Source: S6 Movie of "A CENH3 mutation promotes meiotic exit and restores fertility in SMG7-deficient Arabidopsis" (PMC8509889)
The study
The authors work on cell division in Arabidopsis thaliana, mainly on how pollen mother cells finish meiosis. They also study a mutation in the gene for the centromeric histone CENH3, on which kinetochores are built, and ask whether it affects mitosis in root cells.

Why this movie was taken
It is the wild-type recording in a comparison of wild-type and CENH3-mutant roots treated with oryzalin, a herbicide that disrupts microtubule polymerization. It shows a living wild-type root tip expressing HTA10:RFP, a fluorescent chromatin marker, shown in greyscale, so bright areas are chromatin in nuclei; microtubules are not labelled. The dose is given as 1.5 µM, with oryzalin solution added 10 min before imaging. Single panel, inverted confocal microscope, 40x objective, one frame per minute, 60 frames; the printed clock runs from 0:00 to about 0:59 (h:min). The printed scale bar reads 8 µm in the first frame and 7 µm in the last.

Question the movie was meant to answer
In wild-type root cells exposed to this dose of oryzalin, does mitosis proceed, and how long do its phases take?

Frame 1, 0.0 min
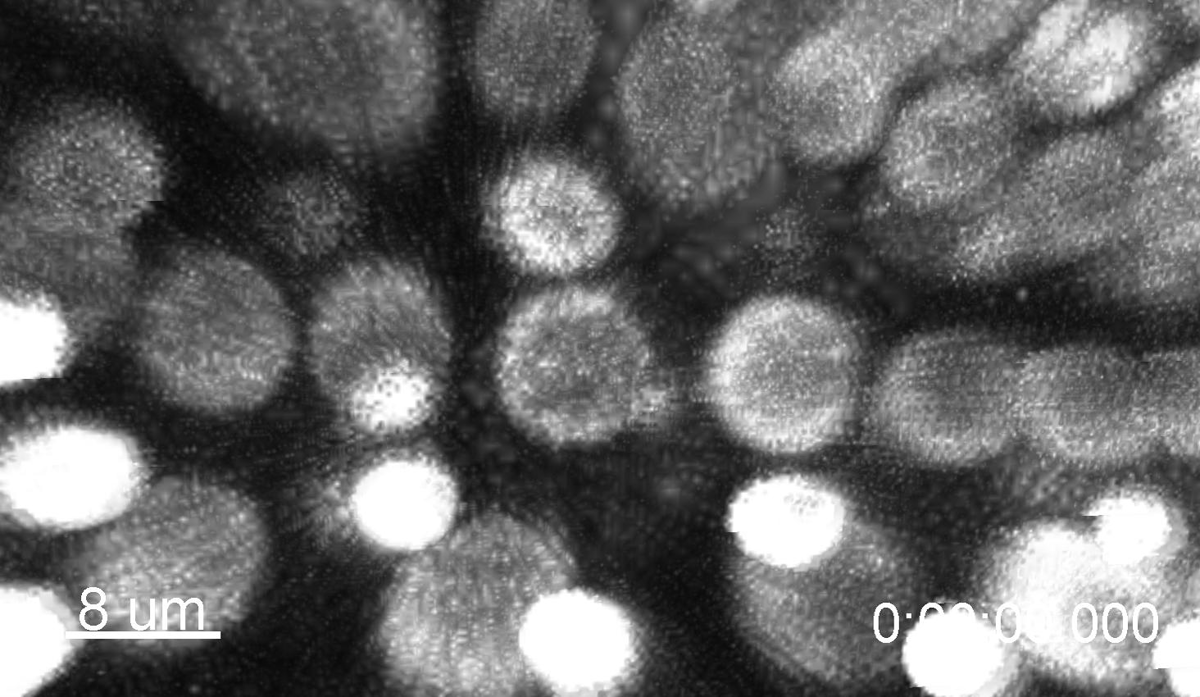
The root tip is a proliferating tissue in which HTA10:RFP, a tagged histone H2A, reports where chromatin lies and how tightly it is packed. In a normal plant mitosis, chromosomes condense, the nuclear envelope breaks down, and spindle microtubules attach to kinetochores built on CENH3. Chromosomes align, sister chromatids separate, and a phragmoplast, also made of microtubules, builds the new cell wall. Oryzalin binds plant tubulin and blocks polymerization, so it should weaken kinetochore attachment. In other work, unattached kinetochores keep the spindle checkpoint active and delay anaphase; a low dose may slow mitosis rather than stop it. This recording sets the wild-type timing against which CENH3-mutant roots can be judged.

About 10 min into treatment, most cells appear to be in interphase: their chromatin fills rounded or oval nuclei with fairly even, finely grained signal, and no metaphase plate or pair of separating chromosome sets is clear. One smaller, brighter, coarsely grained nucleus near the centre, and the mottled one just below it, could be approaching prophase, but a single frame cannot show this. The intensely bright, smooth ovals overlapping dimmer nuclei are probably compact nuclei of another cell layer; because their signal is saturated, brightness alone does not make them mitotic.

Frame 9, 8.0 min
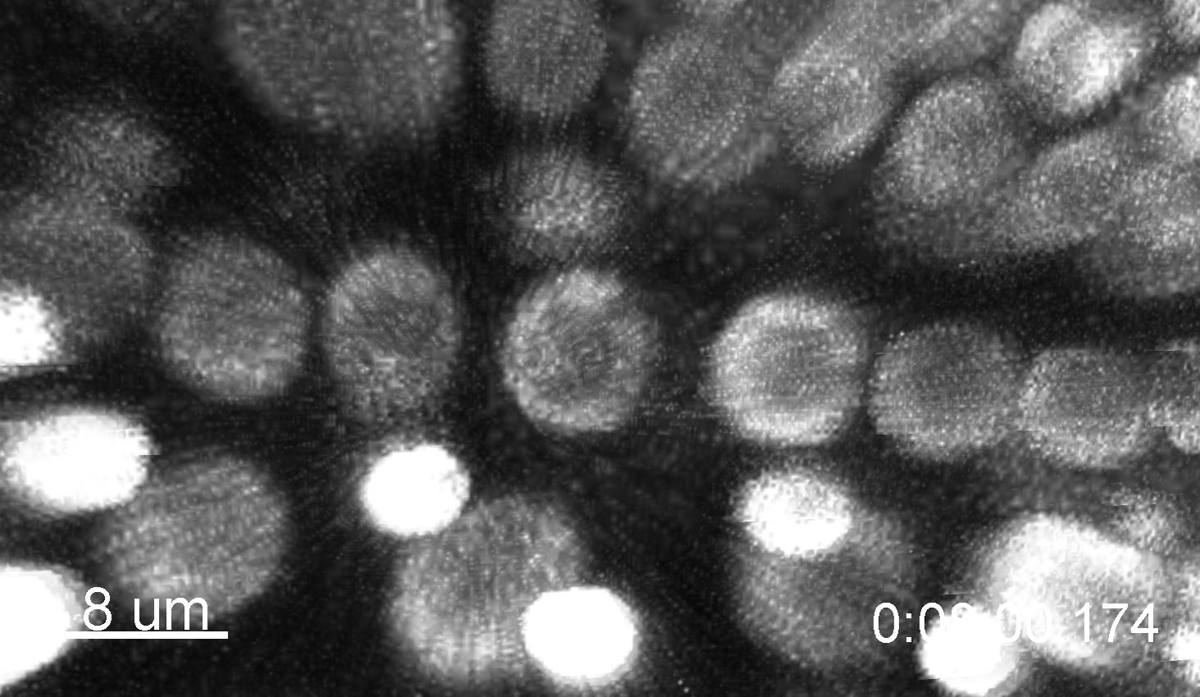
About 18 min into treatment, the cells in view remain in interphase: none shows chromosomes condensing into threads, aligning on a plate or separating. The nuclei in the central row keep smooth, rounded outlines, which suggests intact envelopes, and the mottled central nucleus is no more clearly condensed than before. This says little about the drug's effect on mitosis, because oryzalin acts on the spindle and phragmoplast, and no cell here has visibly reached the stage that needs them. Even in a dividing root tip, most cells are between divisions at any moment.

The small, coarsely grained nucleus I flagged as possibly approaching prophase instead dims and blurs steadily, so its entry into mitosis is unsupported. Two compact bright nuclei, one overlapping a central-row nucleus and one at the lower right, fade over the same minutes. The shared fading probably means that the root is shifting through the focal plane, rather than chromatin decondensing or nuclei being lost.

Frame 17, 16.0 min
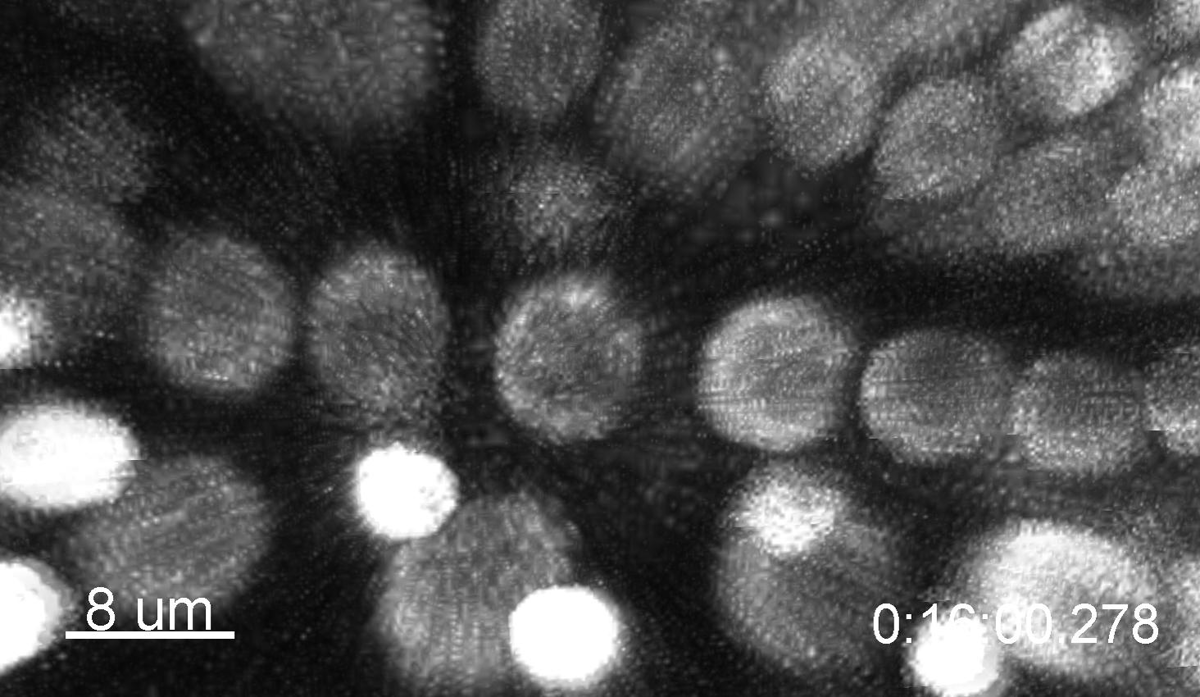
About 26 min into treatment, the cells in view are still in interphase by their chromatin: no nucleus has condensed threads, lost its rounded outline or formed a plate. The mottled central-row nucleus gradually gains a brighter rim around a dimmer middle, probably chromatin surrounding a nucleolus, which excludes most histone signal. Its grain does not coarsen steadily and is no coarser than in several neighbours, so the cell may be in late G2 or very early prophase, but prophase is unsupported. No cell offers a start point for timing mitosis, and the absence of division here cannot be read as a block by oryzalin: the drug disrupts microtubules, and an arrest at the spindle stage would leave condensed chromosomes, which are not seen.

The compact nucleus overlapping the large pale one on the lower right continues to fade, while several similar bright nuclei stay saturated. Nuclei that remain in focus have also dimmed by roughly 10 to 20% since the start, so photobleaching probably adds to slow movement of the root through the imaged depth; a tissue-wide chromatin change is not needed to explain it.

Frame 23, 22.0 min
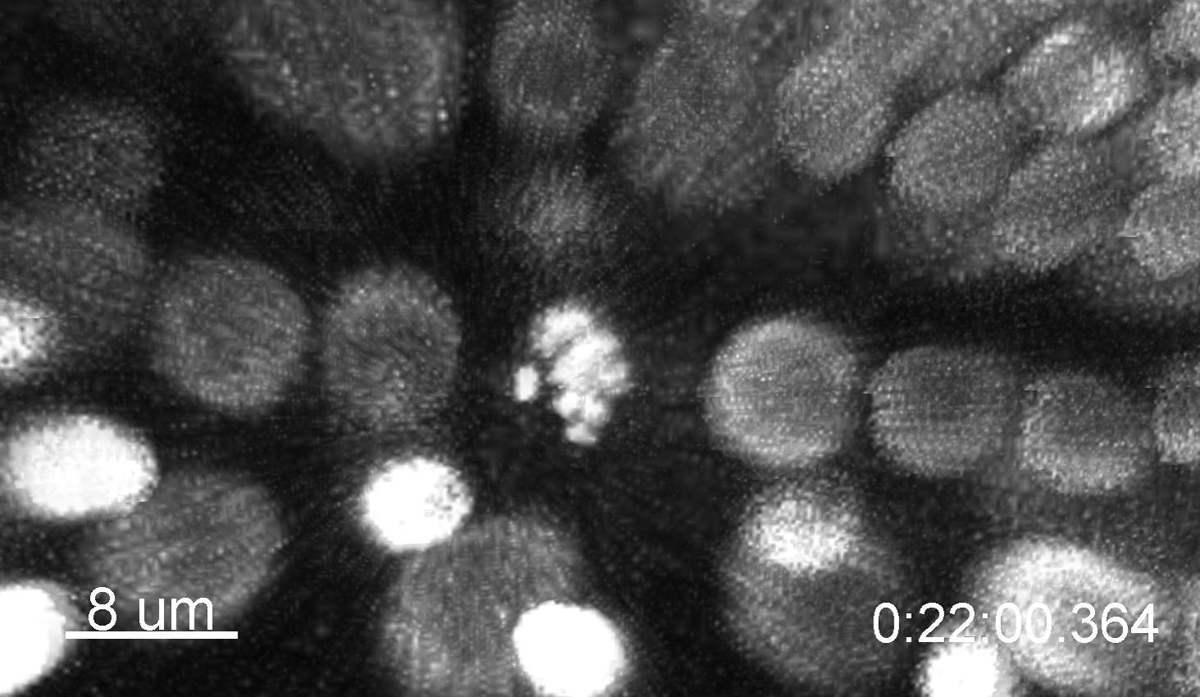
About 32 min into treatment, the mottled cell in the central row has entered mitosis and is now in prometaphase. The visible change is abrupt. Its chromatin first coarsens at 17 to 18 min on the clock, forms bright strands within a shrinking, elongating outline at 19 min, and by 20 min has drawn into a compact cluster of clumps covering about half its earlier area. Losing the rounded nuclear boundary between 19 and 20 min probably marks envelope breakdown, giving a start point for timing mitosis. Before 17 min its texture was no coarser than that of some interphase neighbours, so when prophase began cannot be told from chromatin alone.

By 22 min the chromosomes form an irregular mass, with one piece apart on its left side. This may be a chromosome not yet gathered to the plate, common in normal prometaphase; weakened microtubule capture under oryzalin could also contribute, but microtubules are unlabelled. The dose therefore has not prevented mitotic entry; whether the spindle can align and separate these chromosomes remains open. Neighbouring cells stay in interphase.

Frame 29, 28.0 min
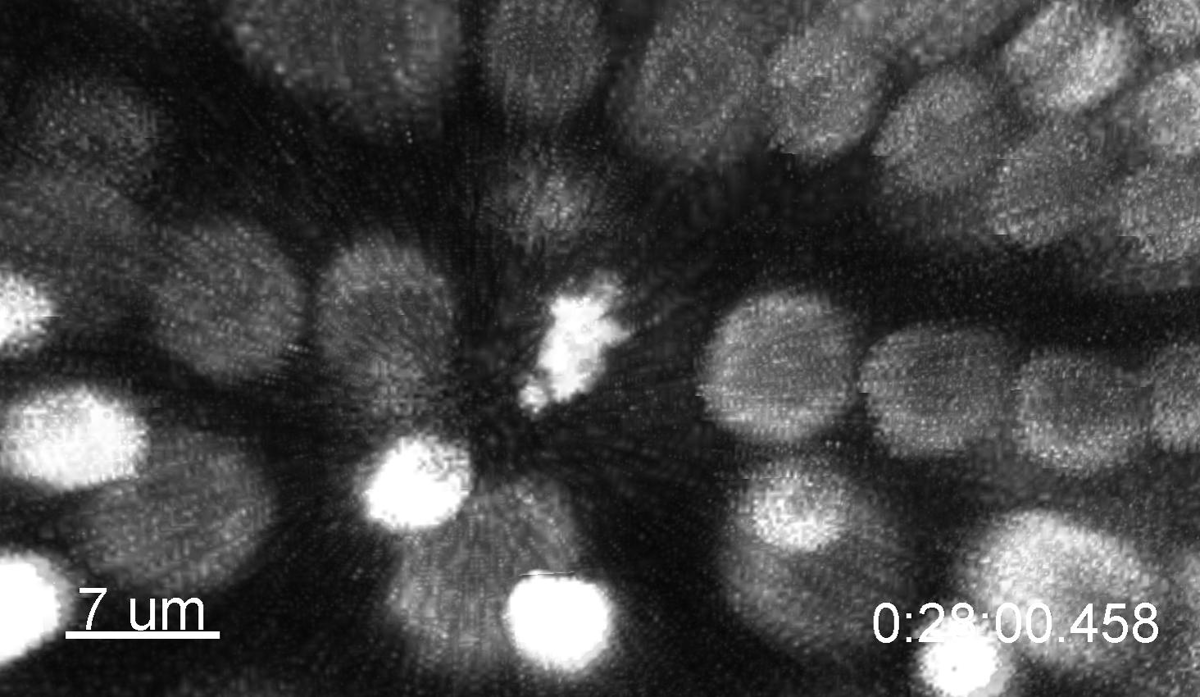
The prometaphase cell in the central row aligns most of its chromosomes into a metaphase plate, so its spindle evidently retains enough microtubules to move chromosomes despite oryzalin. The clumps spread at 23 min, narrow at 24 min and form a compact bar across the cell row by 25 min, about 5 to 6 min after probable envelope breakdown.

One chromosome, or a small group, fails to join and instead swings away. At 24 min it lies almost against the forming plate, about 2.5 µm from the plate's axis; by 26 min it sits about 3.3 µm out, with a clear gap; it then returns at roughly 1 µm per minute and touches the plate's lower end by 28 min. A swing toward one pole followed by a return suggests attachment to that pole alone until the second sister kinetochore was captured. In other systems such a kinetochore keeps the spindle checkpoint active, which fits the absence of anaphase so far.

Between 25 and 28 min the plate also tilts by about 25° and becomes less even, perhaps because the spindle is turning or is weakly anchored. Only chromatin is labelled, so oryzalin's part is unproven. Neighbouring cells stay in interphase.

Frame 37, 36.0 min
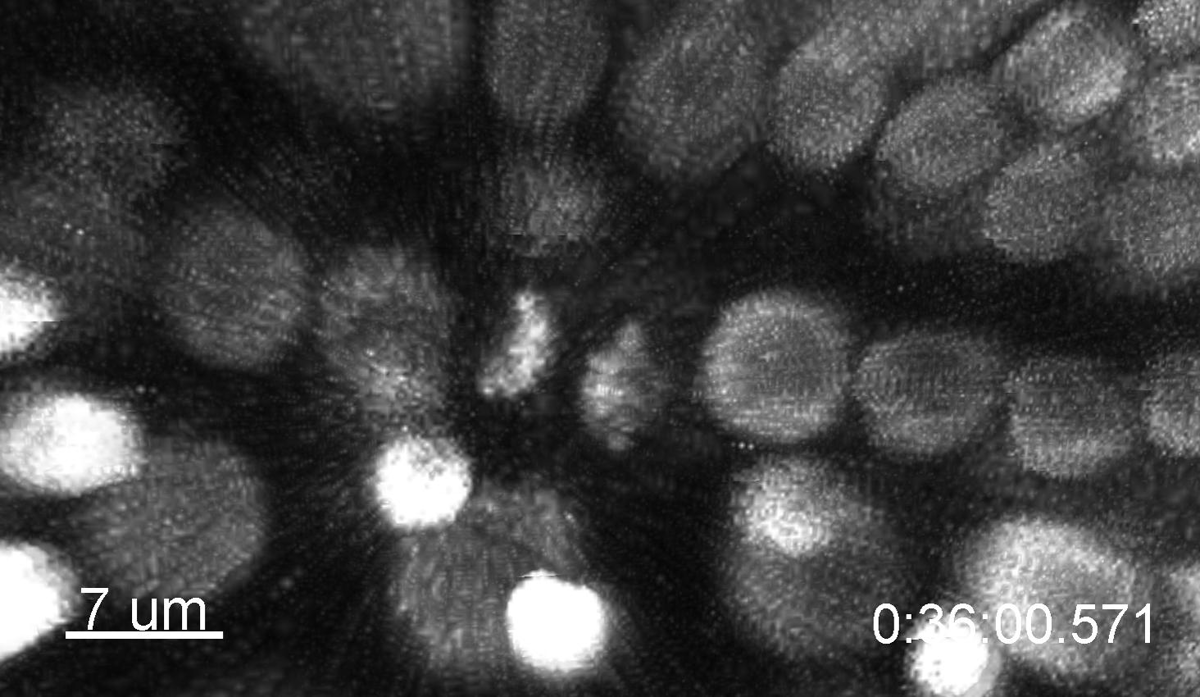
The dividing cell in the central row enters anaphase, probably because its spindle checkpoint is now satisfied, so the spindle keeps enough working microtubules at this oryzalin dose to align and separate chromosomes. The late chromosome, or small group, is still distinct at the plate's lower end at 29 min on the clock, is in contact by 30 min and cannot be told from the plate by 31 min; the plate is compact at 32 and 33 min. By 34 min two sister sets lie apart. Anaphase following within about 2 to 5 min of this last alignment fits a checkpoint delay, though timing alone cannot prove one.

Anaphase begins between 33 and 34 min, about 13 to 15 min after probable envelope breakdown and 8 to 9 min after the plate formed. The sets move along the cell row, about 2.4 µm apart at 34 min, 3.6 µm at 35 min and 4.3 µm at 36 min, so separation is already slowing. A small piece of chromatin hangs from the lower end of the right-hand set and moves with it, probably a trailing chromosome arm; no bridge or chromosome is left between the sets. The right-hand set is dimmer and softer, probably because it lies partly out of focus. Whether the phragmoplast completes division remains open. Neighbouring cells stay in interphase.

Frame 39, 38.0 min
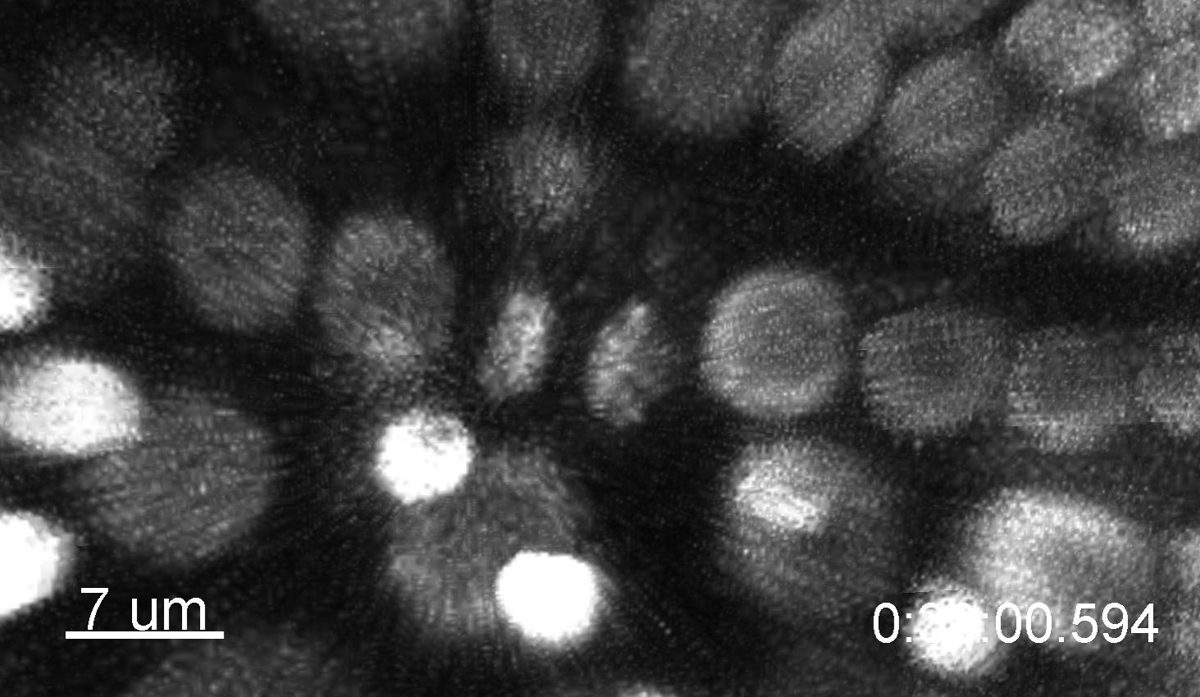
The dividing cell is passing from anaphase into early telophase: its spindle has largely finished pulling the sister chromatids apart, and the two chromosome sets are beginning to form daughter nuclei. The sets gain only a little more distance, from about 4.3 µm at 36 min to 4.6 µm at 37 and 38 min, which is their widest so far. Over the same minutes the set on the left changes from a ragged, bright bar to a smoother, dimmer oval, while the one on the right broadens but remains clumpy. This probably marks early decondensation and envelope reassembly, although the drifting root could contribute through focus.

The gap between the sets contains no clear lagging chromosome or bridge. The late-aligning chromosome cannot be followed after it merged with the plate, so equal segregation is likely but not shown. In other plant cells a phragmoplast assembles here and builds the cell plate; neither is labelled, so whether it withstands oryzalin remains open. Telophase is under way by 38 min, about 4 to 5 min after anaphase onset. Neighbouring cells stay in interphase.

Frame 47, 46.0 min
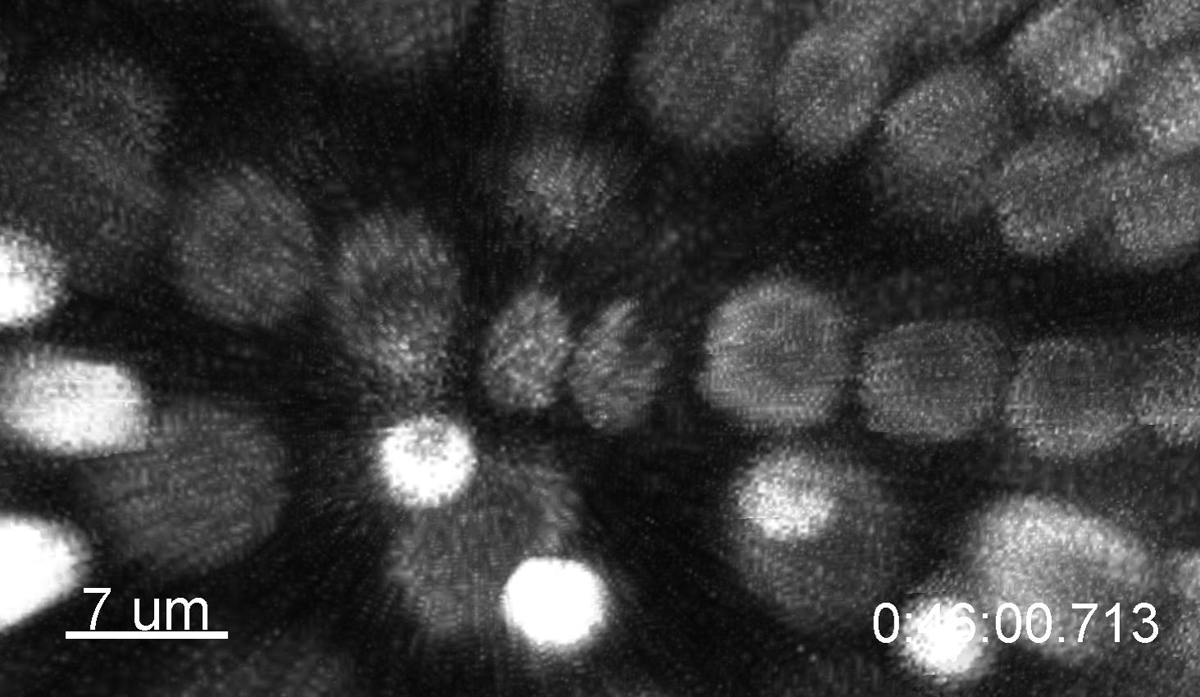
The two daughter nuclei are decondensing their chromatin and swelling as the cell moves through telophase toward interphase, so nuclear division has gone ahead under oryzalin. Their HTA10:RFP signal falls to nearly that of neighbouring interphase nuclei, and both broaden from narrow bars into ovals by 46 min, about 26 min after probable envelope breakdown. They are still smaller than their neighbours and retain a patchy texture, so chromatin has probably not fully relaxed.

The nuclei also draw together: their centres move from about 4.6 µm apart at 38 min to 4.0 µm by 41 min and slightly under 4 µm by 45 to 46 min, and swelling then closes most of the remaining gap. Spindle disassembly probably removes the force holding them apart. A phragmoplast weakened by oryzalin could let them approach, but the drug is not needed to explain it: in the untreated CENH3-mutant recording of the same study a dividing cell's daughters also draw together after anaphase until they nearly touch, whereas in the untreated wild-type recording one larger cell keeps its daughters far apart. With neither phragmoplast nor plate labelled, whether cytokinesis succeeded is unresolved; the nuclei remain distinguishable. Neighbouring cells stay in interphase.

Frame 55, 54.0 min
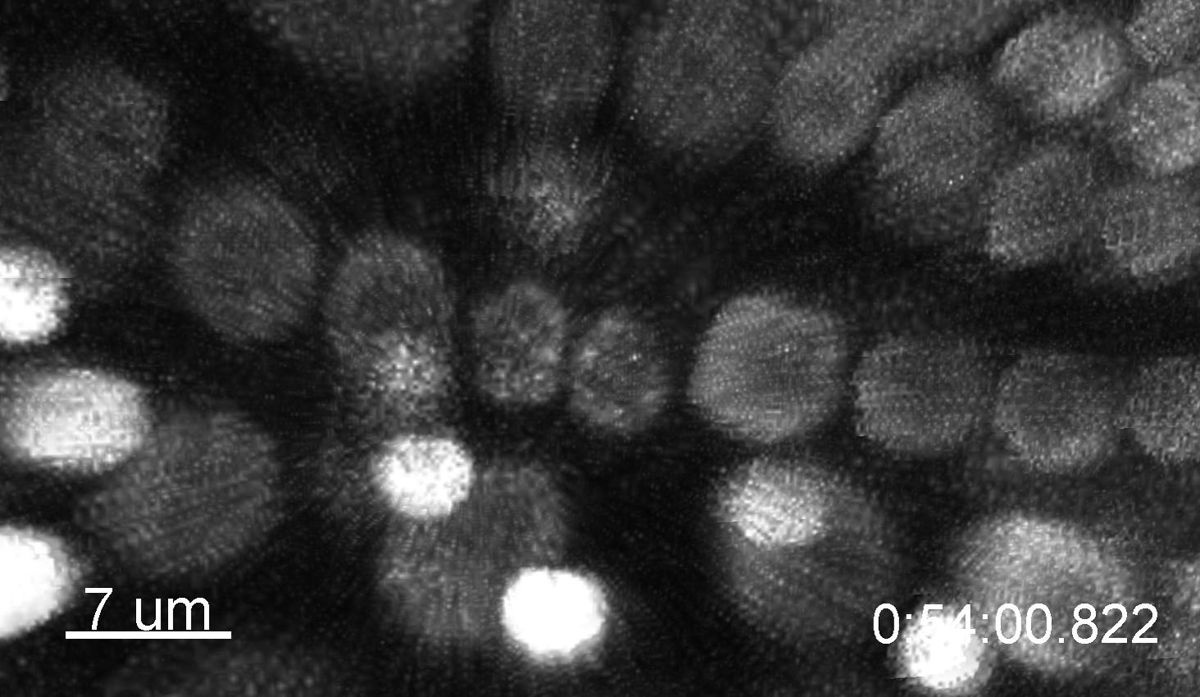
The two daughter nuclei are returning to interphase organization, rounding into clearly bounded ovals about 34 min after probable envelope breakdown and 20 to 21 min after anaphase onset. Their ragged texture gives way to a chromatin rim around a dimmer middle, clearest in the right-hand daughter at 49 to 50 min. This is probably a re-forming nucleolus inside a rebuilt envelope. The brighter specks that persist may be chromocentres, where heterochromatin stays packed. The change is gradual, and both remain smaller than neighbouring nuclei, as expected before G1 growth.

The daughters' centres stay roughly 4 µm apart, so the earlier approach has stopped, and as the nuclei swell only a thin dim seam is left between their facing edges. They do not merge. A cell plate between them would explain this, but separate nuclei could also share one cytoplasm, so cytokinesis remains unproven.

A grainy patch brightens over the nucleus to their left, probably another nucleus drifting into focus; no second cell visibly enters mitosis.

